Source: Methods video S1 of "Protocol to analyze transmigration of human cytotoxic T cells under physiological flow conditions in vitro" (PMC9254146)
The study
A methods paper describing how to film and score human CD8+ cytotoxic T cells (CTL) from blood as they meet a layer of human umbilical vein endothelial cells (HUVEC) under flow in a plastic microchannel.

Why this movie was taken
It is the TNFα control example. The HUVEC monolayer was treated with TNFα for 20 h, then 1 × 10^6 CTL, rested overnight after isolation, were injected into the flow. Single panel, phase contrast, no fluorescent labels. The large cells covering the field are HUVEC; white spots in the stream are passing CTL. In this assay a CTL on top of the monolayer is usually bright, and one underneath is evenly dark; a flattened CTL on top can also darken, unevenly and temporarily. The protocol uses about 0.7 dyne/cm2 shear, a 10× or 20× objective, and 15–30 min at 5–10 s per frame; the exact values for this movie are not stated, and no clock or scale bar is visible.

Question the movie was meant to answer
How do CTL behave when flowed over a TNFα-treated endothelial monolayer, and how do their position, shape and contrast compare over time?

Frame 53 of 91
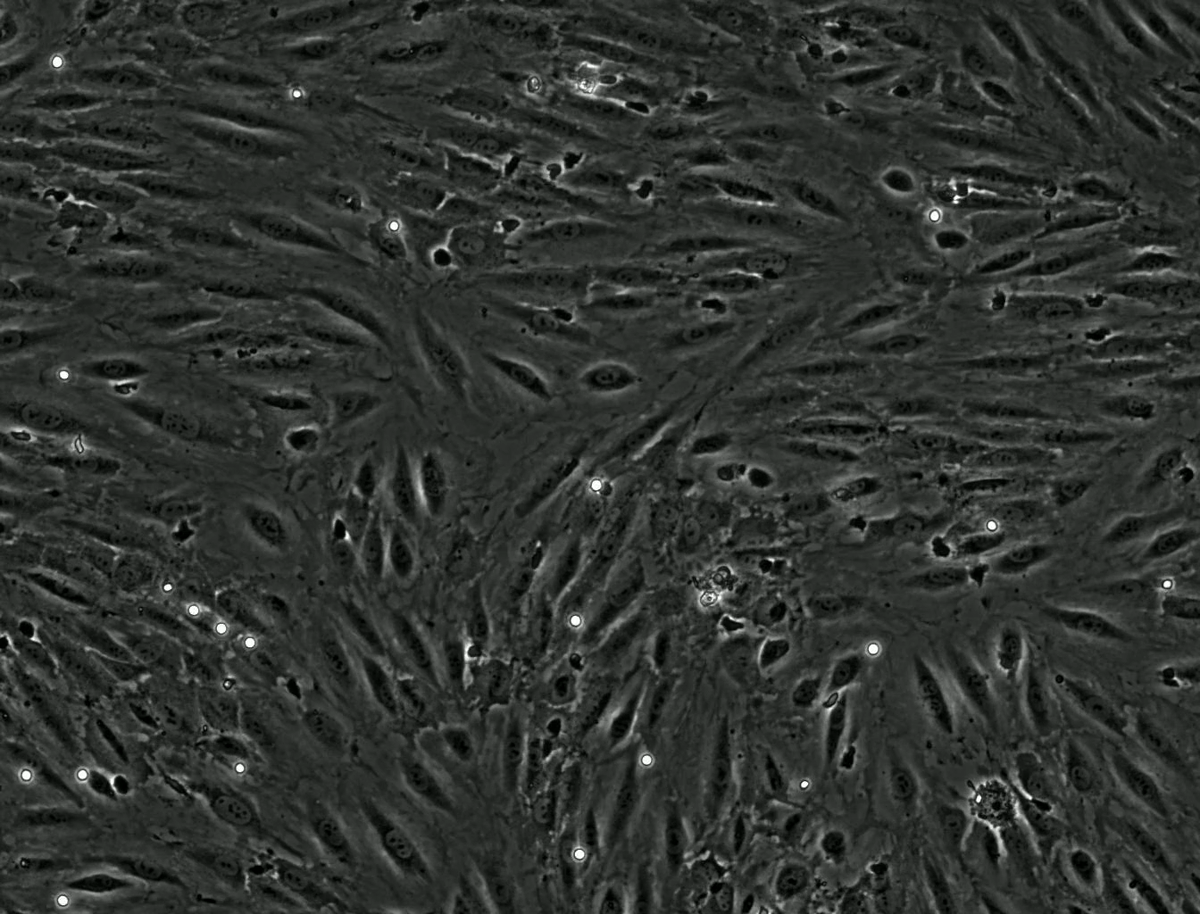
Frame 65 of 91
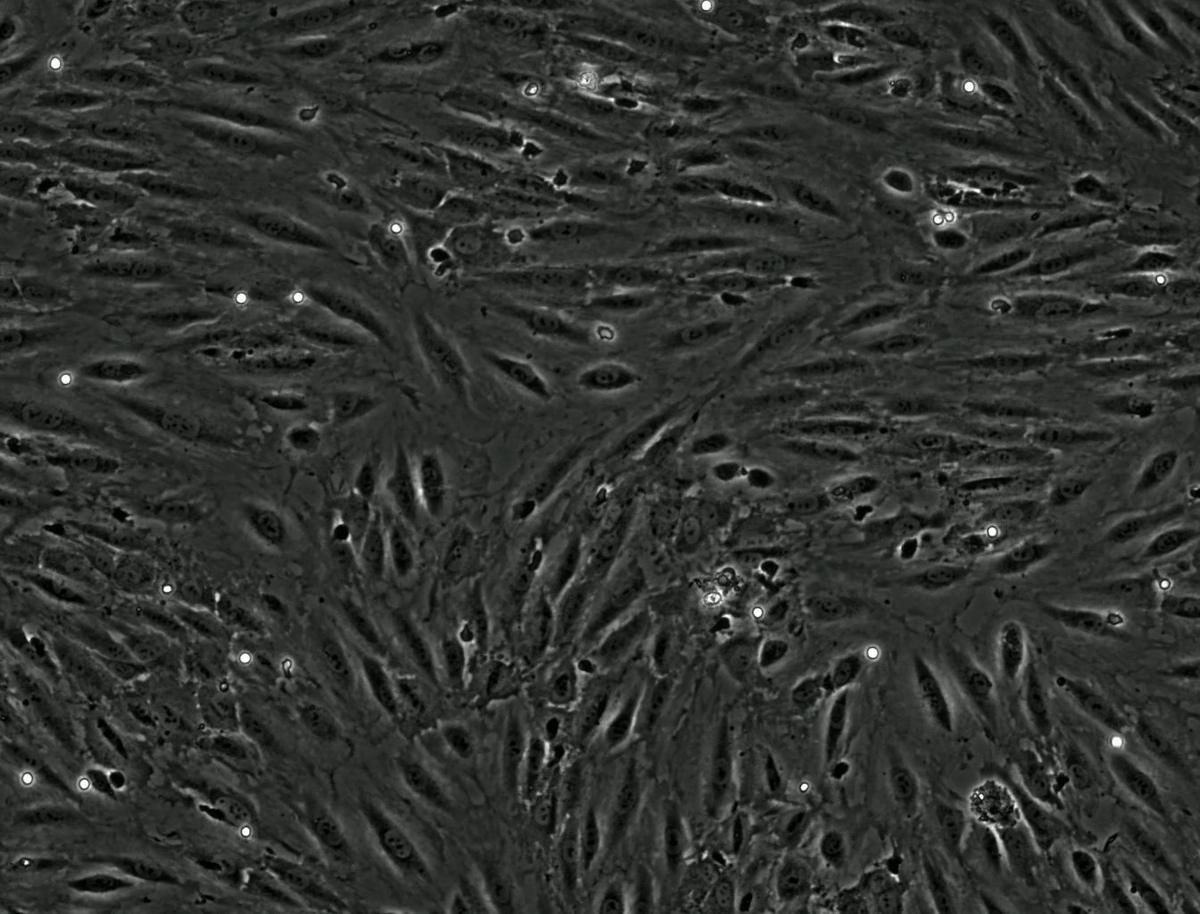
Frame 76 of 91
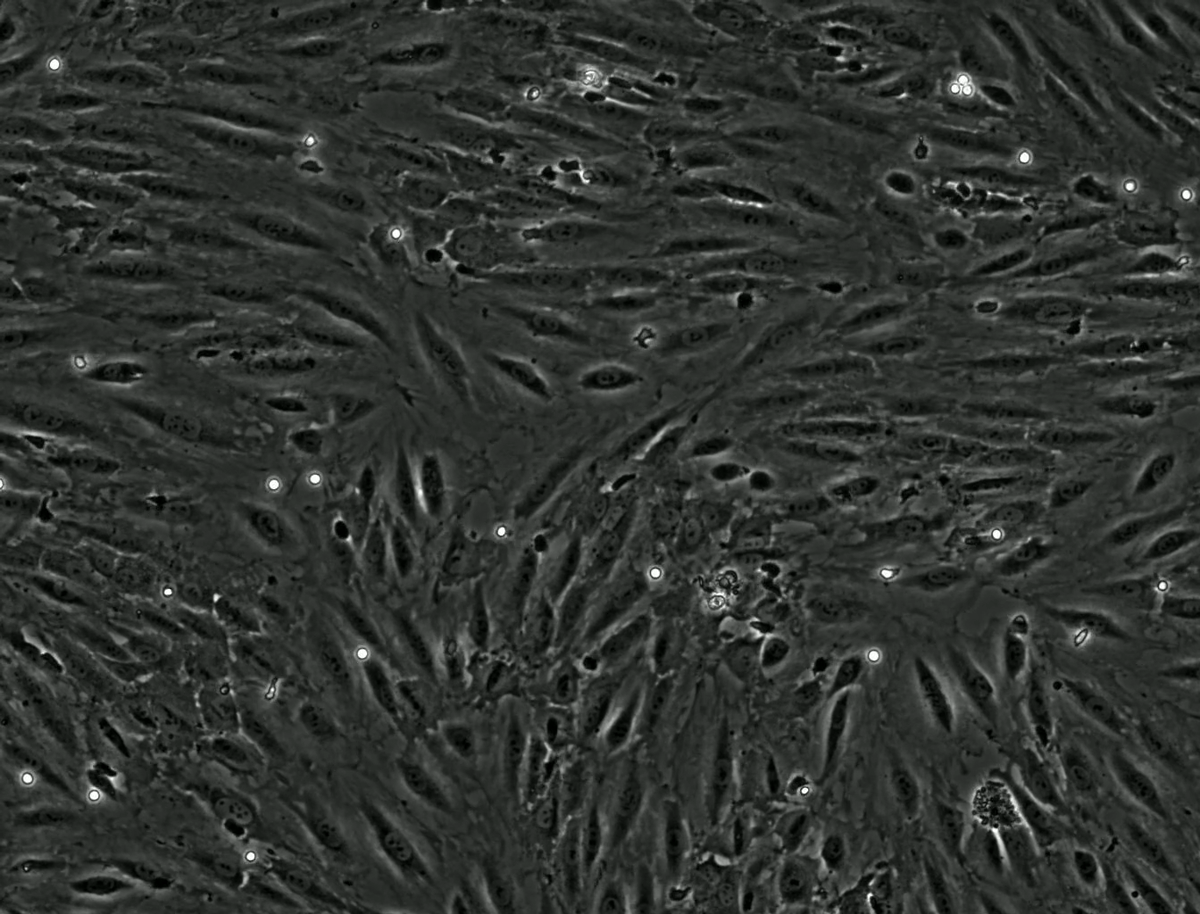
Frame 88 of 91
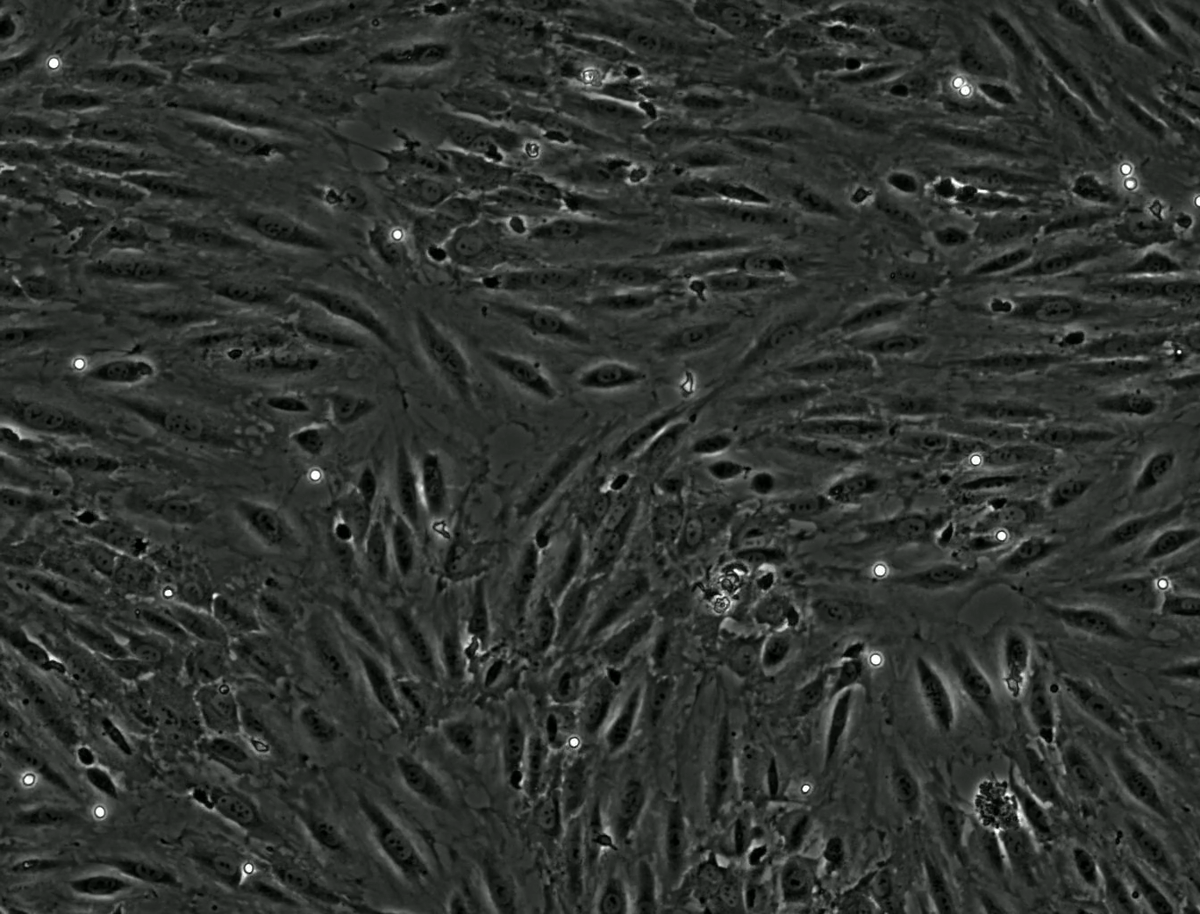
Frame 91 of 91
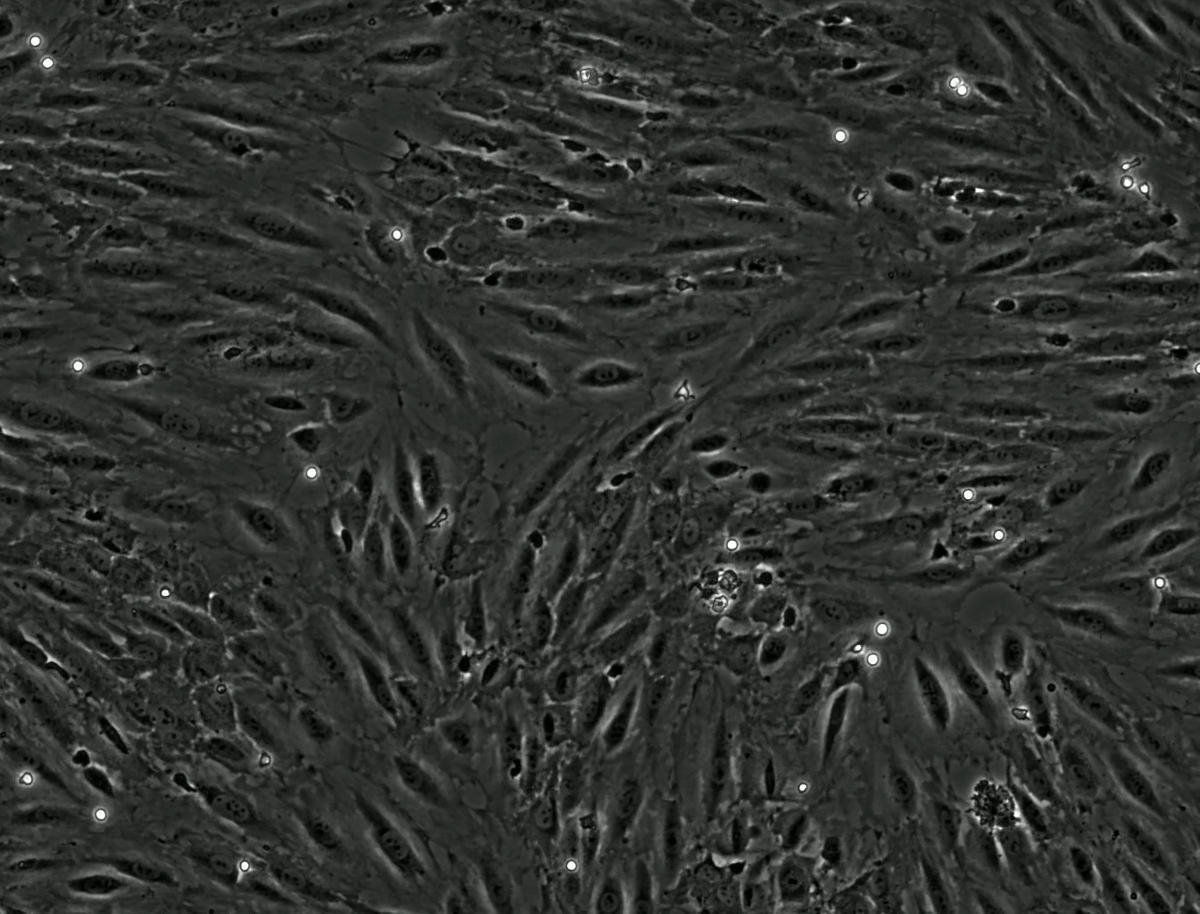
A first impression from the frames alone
One CTL runs a full reverse sequence: dark and motile, half-bright, lobed, round, then swept along by flow. The cell is dark at 65-67, has bright spots inside a dark body at 70, is bright with a point at 73-76, a lobed outline at 78, a two-lobed dumbbell at 80, and a sphere at 83-88. By 91 it has slid several diameters to the held CTL. Its final flow-side position is well supported because drag appears to move it. The earlier position is not: it either lay flat and dark on top for about 20 frames, or entered and came back out. Reverse transmigration is known for some leukocytes, but nothing here proves it. Either reading matters for an assay that scores dark cells as crossed.

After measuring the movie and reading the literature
Dark, crossed-looking T cells turn bright again
In one TNFα control movie, four T cells that had looked as dark as crossed cells for about 12 to 50 frames turned bright again, one of which was then washed downstream, although the protocol says crossed cells never resurface; whether they had really been under the cell layer was not measured.

The test that would settle this, depth of the T cell relative to the endothelial sheet, cannot be made in an unlabelled phase movie. What follows separates what is seen from what is inferred.

Seen: the first reader's sequence is real. At every frame the focal T cell is compact and dark until 68, shows small bright spots at 69-70, carries a bright bead on a dark body at 71, is mostly bright at 72, becomes lobed, rounds up by 83-85, and moves about 59 px downstream between 88 and 91. No other cell lands at the site. Traced back, a bright T cell turned dark at 14-16 through a similar bead-and-body shape and is probably this cell; the link crosses an eleven-frame grey stretch at a HUVEC nucleus and is inferred. The dark phase would then be about 53 frames, not 20.

Four cells with long dark phases return in this field, the focal one included, one after 40 dark frames leaving a fixed point and crawling away bright; a fifth starts at 89-91. Dark cells that never returned were not counted, so there is no rate. None was found in two other movies, but the search missed the focal cell, so that says little.

Where was the cell while dark? The source paper says re-brightening cells were only flat on top, and that crossed cells 'will not resurface'. Yet by darkness and compactness the focal cell looks crossed: its core is below 0.25 of background in 20 of 20 frames at 49-68, against 0 of 29 in the paper's own false-positive cell.

Several measurements go the other way. Early in the dark phase only 11 of 22 frames are that dark. Evenness and footprint do not separate crossed from flat cells. Magnification differs between movies and the false-positive cell was poorly outlined. One cell became darkest of all for about four frames and returned, so darkness alone does not prove crossing. Entry was viewed for the focal cell only.

I favour reverse transmigration (about 0.55) over a cell flat on top throughout (about 0.28). Either way the paper's two criteria, dark compact look and later return, disagree about this cell in its own control, where it calls such flattening very rare.

The kind of event is known: monocytes on TNFα-treated HUVEC are scored as returning by this same dark-to-bright change, and T cells cross blood endothelium both ways in transwells. I did not find a filmed round trip by human cytotoxic T cells; searches covered open papers only and the companion study was not found.

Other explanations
1. Flat dark cell on top throughout, the authors' false-positive class, about 0.28. For: the paper's rule that a cell turning bright again was not crossed, the uneven frames 17-28 and 38-48, and brief maximal darkening of 79,362. Against: 20 of 20 very dark compact frames before the return, and the bead-and-body return; the paper calls flattening very rare in controls, yet at least 4 such cells are here.
2. Partial crossing with a tail kept on top, about 0.1. For: 79,362 and 868,617 look like this. Against: no bright remnant on the focal cell at 49-68.
3. Passage through a gap or under a loose edge rather than beneath an intact sheet, about 0.05. For: a brighter patch stays where the cell had been. Untested, because HUVEC are unlabelled.
4. A different cell landed, below 0.02; excluded by frame-by-frame continuity.
5. Focus or display artefact, below 0.01; neighbouring cells do not change together.

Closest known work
Nearest opened: PMC13403075. Monocytes on TNFα-treated HUVEC in the same type of flow channel; return from phase-dark to phase-bright or grey is scored as reverse transmigration, citing Bradfield et al. 2007. Same sign, direction and assay; differs in cell (monocyte), TNFα time (4-6 h versus 20 h) and length (120 min). What is left as new: human CD8 T cells, and the bead-like mirrored return in a movie whose paper denies resurfacing.
PMC5431648 (opened): T cells placed basally cross blood endothelium equally in both directions in transwells; no single cell followed in and out.
PMC6527389 (opened): CD4 T cells on HUVEC under flow, tracked only until the phase change.
PMC9254146 (opened): says CTL do not resurface.
Not opened: PMC1988941 (Bradfield 2007, seen as a citation), PMC4504024 (neutrophil return in mouse venules, abstract opening only).

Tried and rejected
Landing of a second cell at 69-73: rejected on full-rate frames. Drift and brightness change: rejected. Three automatic searches for dark-to-bright changes (a check ran out of memory) mostly returned landings beside HUVEC nuclei and bright endothelial edges and missed the focal cell, so their totals are not used; the listed cells were checked by eye and are a minimum. Cell 1154,654 was patchy grey before brightening and is not counted. Uniformity (SD) and footprint were tried as separators of crossed from flat cells and failed. Bright-pixel count of the focal cell was spoiled by halo. Frame interval is not stated, so no times or rates.

